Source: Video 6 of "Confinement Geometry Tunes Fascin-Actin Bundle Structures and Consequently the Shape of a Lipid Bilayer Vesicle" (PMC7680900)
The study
The authors enclose purified actin and actin-crosslinking proteins (fascin, α-actinin, or both) in giant unilamellar vesicles (GUVs), cell-sized lipid bilayer compartments without cells, and examine the actin structures and the vesicle shapes by spinning disk confocal microscopy.

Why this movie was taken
It is part of a set in which vesicles with different crosslinkers are exposed to 488 nm light. Here the crosslinker is α-actinin alone, without fascin, at an α-actinin/actin molar ratio of 0.2. Actin is normally 5 µM, 10% of it labelled with ATTO 488. Only the actin channel is shown, in greyscale, as a single panel; the lipid membrane is not shown. The 488 nm light both excites the label and is the treatment: 3 s exposure per frame, 1 frame every 3 s. The printed clock runs from 0 to 240 s. Scale bar 10 µm.

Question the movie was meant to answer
What happens, if anything, to α-actinin-actin bundles in a vesicle during prolonged exposure to 488 nm light?

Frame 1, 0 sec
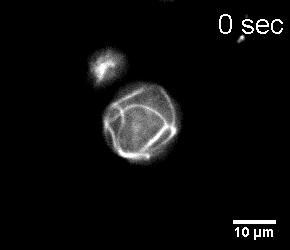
This giant vesicle is a cell-free cortex model: a lipid bilayer about 17 µm across enclosing purified actin and α-actinin, with no motor protein listed. Actin polymerises into filaments, and α-actinin, an antiparallel dimer roughly 35 nm long with an actin-binding site at each end, ties them into bundles. From other work, its crosslinks are widely spaced, compliant and constantly unbinding and rebinding, so its bundles are looser than fascin's. Because a filament's persistence length is comparable to the vesicle's size, and bundles are stiffer still, long bundles must bend to fit inside.

At the start the actin is already bundled into a connected network. Several bundles arc along the vesicle periphery, others run almost straight across the view, and they meet at bright junctions where filaments probably overlap or merge. The haze between them is probably unbundled filaments, monomer and some out-of-focus actin. That haze outlines a nearly round vesicle, so the bundles are not visibly deforming the unlabelled membrane. A smaller neighbour also holds concentrated actin, but is blurred.

The experiment asks whether 488 nm light alters this network. Excited ATTO 488 will bleach and could generate reactive oxygen species that sever filaments or damage crosslinkers, so dimming alone would not prove disassembly.

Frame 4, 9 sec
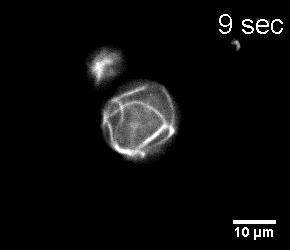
The α-actinin-actin network is turning almost as one body, so its connections are holding through the first 9 s of nearly continuous light. The straight thick bundle, the upper bundle opposite it and the side bundle all tilt clockwise by about 5-7°, nearly all of it between 3 and 9 s, while the main junctions persist and the long arc keeps its curvature. If crosslinks were giving way widely, bundles should slide apart or straighten independently, and they don't.

The turning needs no motor: by estimate, thermal rotation of an object this size in water is several degrees over this time, and slight flow could add to it. With the membrane unlabelled, I can't tell whether the whole vesicle rotates or the network turns inside it. The thin inner bundle's fading lower end has probably tilted out of the focal plane. Any photodamage is so far too small to show as severing or obvious dimming.

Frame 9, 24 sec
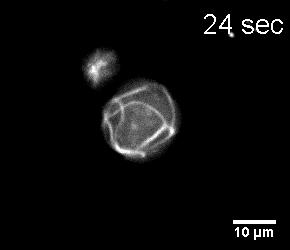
The network's in-plane turning has stopped, and the α-actinin-actin bundles hold almost the same arrangement from 9 to 24 s. The long arc, the upper and side peripheral bundles and the main junctions keep their positions and curvature. A turn that stalls fits thermal motion or fading flow better than steady driving.

What changes is mostly which parts lie in focus. The thin inner bundle, whose lower end had faded, can now be followed down toward the bundle along the lower edge. This supports the earlier idea that it had left the focal plane rather than broken, and suggests a slight tilt or flexing of the network.

The thick straight bundle and the lower-edge bundle look somewhat dimmer. Early bleaching of ATTO 488 or the same small tilt could explain this, and since both bundles remain continuous there is no sign of severing. The small neighbour drifts about 1 µm away, apparently independently.

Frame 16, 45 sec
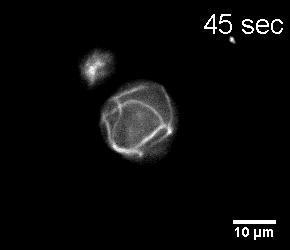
The α-actinin-actin network is holding together through 45 s of light, and its bundles keep the same arrangement while vesicle and network drift together by about half a micrometre. The long arc stays bent and the main junctions remain joined. A bundle held bent stores elastic energy and would tend to spring straighter if its attachments failed, so crosslinking probably still carries this load, although confinement by the membrane helps too.

The thin bundle near the lower periphery fades. The link between the lower end of the thick straight bundle and the lower-edge bundle, present from the start, looks weakest near 33 s and is a little clearer at 45 s, but never disappears. Because neighbouring bundles stay sharp and continuous, a slight further tilt or flexing through the focal plane explains both changes better than severing or a new crosslink. The modest dimming of the side bundle fits ATTO 488 bleaching or the same focal shift.

Outside, a small actin-bright particle, perhaps a free bundle or aggregate, tumbles and wanders as expected for Brownian motion.

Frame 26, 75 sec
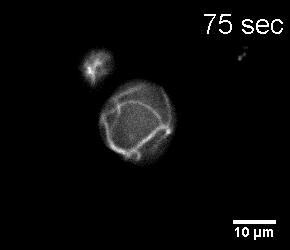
The α-actinin-actin network remains connected at 75 s, but its lower part is rearranging while the rest largely holds. The long arc keeps its bend and the junction beside it stays joined. At the lower periphery, the thick straight bundle and the lower-edge bundle now converge in a clear V, about 2 µm from where they seemed to meet, and a short hooked segment projects beyond it. This developed gradually from about 54 s, without the sudden recoil expected if a loaded bundle snapped.

The corner in the lower-edge bundle has also become rounder. Turnover of α-actinin crosslinks could let bundles slide or flex locally, but tilting would also bring different parts of a three-dimensional network into focus. The softer upper bundle favours some tilt, so the hook could be a free end or a curved stretch newly in focus.

The bundles are modestly dimmer, consistent with ATTO 488 bleaching, yet remain continuous. This argues against wholesale light-induced disassembly so far.

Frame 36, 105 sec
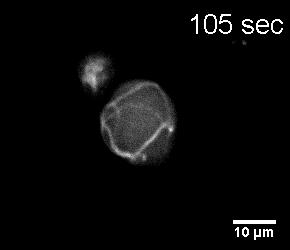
The α-actinin-actin network is still connected at 105 s and has begun to turn anticlockwise, opposite to its first turn: the thick bundle and the upper bundle both swing by about 6-7°, mostly after 87 s. A reversal fits thermal rotation or weak flow, and the shared swing shows that force still passes through the junctions.

The network is probably also tilting or shifting through the focal plane rather than coming apart. The upper bundle sharpens, most clearly by about 90 s, and now runs continuously around a bend into the bundle on the far flank, while the long inner arc fades over the same period. Bleaching of ATTO 488 alone would dim both, and general disassembly would not make one bundle clearer. The arc fades nearly in place, keeping most of its bend, with no visible gap or recoil. Loss of filaments from this thin bundle remains possible, but a focal change explains both bundles at once. The hook's reduction to a small spot also favours a curved stretch leaving focus.

The V where the thick and lower-edge bundles meet softens near 90 s but is a corner again, wider, at 105 s, so that junction flexes or tilts without letting go. Haze beyond the straight upper bundle still traces a rounded vesicle, giving no clear sign that the bundles deform the membrane.

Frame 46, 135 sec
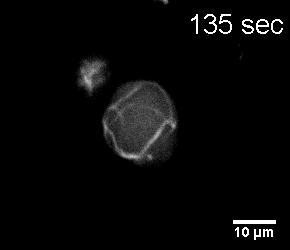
The α-actinin-actin network keeps turning anticlockwise, by about 6° more as a whole and mostly by 120 s. The thick bundle gains about 4° and the upper bundle about 9°, so the network turns together but also flexes or tilts, and the side bundle bows further inward. Their junctions move with them, which shows that force still passes through the network after 135 s of light. The small spot beyond the lower corner travels with that corner, so it is probably attached to the network rather than a loose fragment.

The inner arc is traceable again, faintly, reaching toward the junction with the thick bundle, while the bend of the upper bundle fades. This recovery supports a focal shift over filament loss as the reason the arc had faded. The haze has lost about an eighth of its brightness since 105 s and the bundles dim in step, which fits ATTO 488 bleaching.

I see no severing, recoil or collapse. The outline the haze traces is still smooth but slightly more elongated, about 1.13 times longer than broad against 1.09 at 105 s. A slightly slack membrane over stiff bundles would allow this, though I can't confirm it without a membrane label.

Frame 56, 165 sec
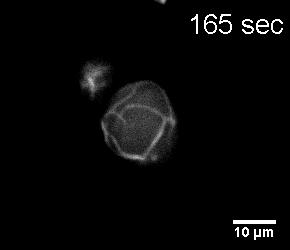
The α-actinin-actin network is still connected at 165 s, and it keeps tilting and flexing rather than dissolving. The inner arc returns as a continuous bundle, its contrast about doubling between 132 and 144 s, and joins the top of the thick bundle. Bleached or lost label is unlikely to recover this way so quickly, so the arc probably left focus and came back; regrowth with its old curvature is much less likely. The upper bundle softens meanwhile, as expected if the focal plane now cuts a different level of the network.

The motion is not that of one rigid body. The thick bundle turns about 6° further anticlockwise and bows slightly by the end, while the upper bundle turns only about 3° and the side bundle bows further inward. The corner between the thick and lower bundles softens at 135 s and is sharp again from about 138 s, as it was at 111-129 s, so its shape fluctuates reversibly and needs no crosslink loss. Tilt explains much of this, though compliant α-actinin junctions may also act as hinges.

The haze looks a little flatter at the upper left, but without the membrane label I can't call that bundle-driven deformation.

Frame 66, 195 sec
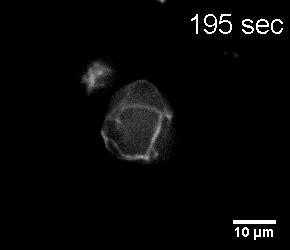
The α-actinin-actin network is still connected at 195 s, and it has turned about 9° further anticlockwise, mostly by 180 s, before settling. The thick bundle, inner arc and peripheral junctions all move the same way, so crosslinks still transmit force.

The vesicle now looks less round. From about 171 s the haze tapers above the arc, its flanks flatten, and a blunt corner sits where the thick bundle's upper junction meets the periphery. Any plane through a sphere gives a circle, so tilt alone can't explain this outline. A slack membrane propped out by stiff bundles would fit, but uneven haze could mislead without the membrane label.

The upper bundle fades between about 174 and 183 s, and the curved bundle beside it shrinks to a short stub. From about 189 s a faint, steeper strand runs between the apex and the arc, possibly the same bundle seen at another level. With the arc's earlier recovery, this makes a focal shift likelier than severing, though local loss isn't excluded. The thick and lower bundles stay continuous, arguing against general light-induced disassembly.

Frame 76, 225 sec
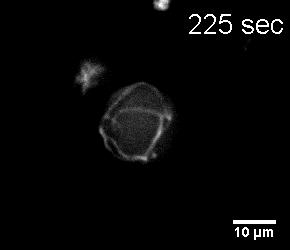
The α-actinin-actin network remains connected at 225 s, and its large turn has stopped: the thick bundle keeps nearly the same orientation and bows a little more. Most of the change is along the upper left flank. From about 201 s a thin bundle sharpens between the apex and the inner arc, and by 225 s a continuous bundle runs from near the apex down to the side junction. A bundle coming into focus while swinging outward explains this better than new assembly. It could be the upper bundle that faded earlier, though I can't trace it with certainty.

The tapered outline persists, now with actin tracing the apex and flank, which strengthens the idea that stiff bundles prop out a slack membrane. Faint haze beyond this bundle still leaves the true edge uncertain without a membrane label.

The inner arc flattens slightly, and the paired strands beside the side bundle become clearer, fitting modest flexing or tilt. After 225 s of light, neither severing nor general disassembly is visible.

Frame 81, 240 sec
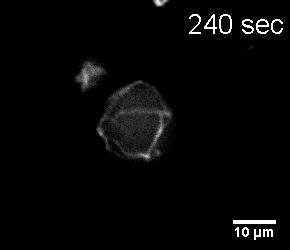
The α-actinin-actin network ends 240 s of light still bundled and connected, while the vesicle becomes more angular. The inner arc flattens until it runs almost straight into the junction with the thick bundle, which barely turns, so the arc is probably flexing or tilting. On the upper left flank, the lower part of the long bundle fades gradually and actin now follows a bent outer edge. Focal shift is likelier than severing, as no recoil appears. The inner of the paired side strands also dims, so local loss there can't be excluded.

Corners now sit at the apex, flank and main junctions with straighter edges between, which fits stiff bundles propping out a slack membrane. Light could have contributed by oxidising lipids and changing membrane area or permeability, but that is a guess without a membrane label or unexposed control.

The haze has faded to about a third of its starting brightness, while the bundles' signal above the haze fell by about half, nearly all before 150 s. ATTO 488 bleaching is the likely main cause of the shared early loss. Filaments released from bundles would have raised the haze relative to the bundles; instead the bundles now stand out more. The movie thus shows flexing and tilt but no general light-induced disassembly or collapse of α-actinin bundles.

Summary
In this cell-free vesicle, actin filaments are tied into bundles by α-actinin, whose crosslinks are known to be compliant and reversible. The bundles arc along the periphery, cross the interior and meet at bright junctions, forming one connected network with no listed motor. It turned 5-7° clockwise by 9 s, stayed nearly fixed to about 75 s apart from flexing at its lower junction, then turned anticlockwise from about 87 s to 180 s, the thick bundle by a little over 20°, while most major junctions persisted. The motion was probably thermal or due to weak flow. The inner arc faded by 105 s and returned from about 144 s, so focus rather than filament loss probably hid it. The actin-filled outline was slightly elongated by about 135 s, tapered from about 171 s and angular by 240 s, with corners at junctions and the apex. The haze dimmed to about a third of its starting brightness. The bundles' signal above the haze fell by about half by 150 s and then held. ATTO 488 bleaching is the likely main cause of the shared early loss.

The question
For general disassembly the movie gives a clear answer: during 240 s of nearly continuous 488 nm light, the α-actinin-actin bundles dimmed, turned and flexed, but did not disassemble. Major bundles are continuous and connected at 0, 45, 105, 195 and 240 s. Bundle contrast relative to the haze stayed steady to about 150 s and then rose, whereas filaments released from bundles should lower it. In Video 5 of the same set, with fascin added at the same α-actinin ratio and 2 s exposures, the bundles melt into haze by about 140 s and the vesicle rounds up, its bundle-to-haze contrast falling about tenfold. In Video 1, fascin alone under 3 s exposures behaves similarly. The persistence here therefore suggests that light acts on fascin-dependent bundling, or on fascin itself, more than on α-actinin or filaments, although equal light power is assumed. The angular outline is a real change in shape as seen through actin, but I can't attribute it to light. A single focal plane, no membrane channel and no low-light control leave local severing and slow crosslink loss possible.

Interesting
The small neighbour also becomes angular, and its blurred area shrinks by about 30% by 240 s. A shared cause, such as osmotic water loss or lipid oxidation, could slacken both membranes over stiff bundles. Confidence is low to moderate: the neighbour is out of focus and dimming, and the exposed vesicles in Video 1 became rounder instead. Membrane-labelled z-stacks with measured volume, at low and high light doses, would test this.

After about 150 s the haze keeps fading while the bundles' signal above it does not. Unbundled actin might be joining the bundles, but bundles moving into focus, a thinner vesicle or a raised black level in the display could do the same. Confidence is low. Raw-intensity z-stacks with labelled α-actinin would separate these.

The corner between the thick and lower bundles repeatedly softens and sharpens: a V at 63 s, softer near 90 s, a corner at 105-129 s, softer at 135 s and sharp from 138 s. The α-actinin junction could act as a compliant hinge, though tilt could mimic this; confidence is low. Fast three-dimensional tracking would help.

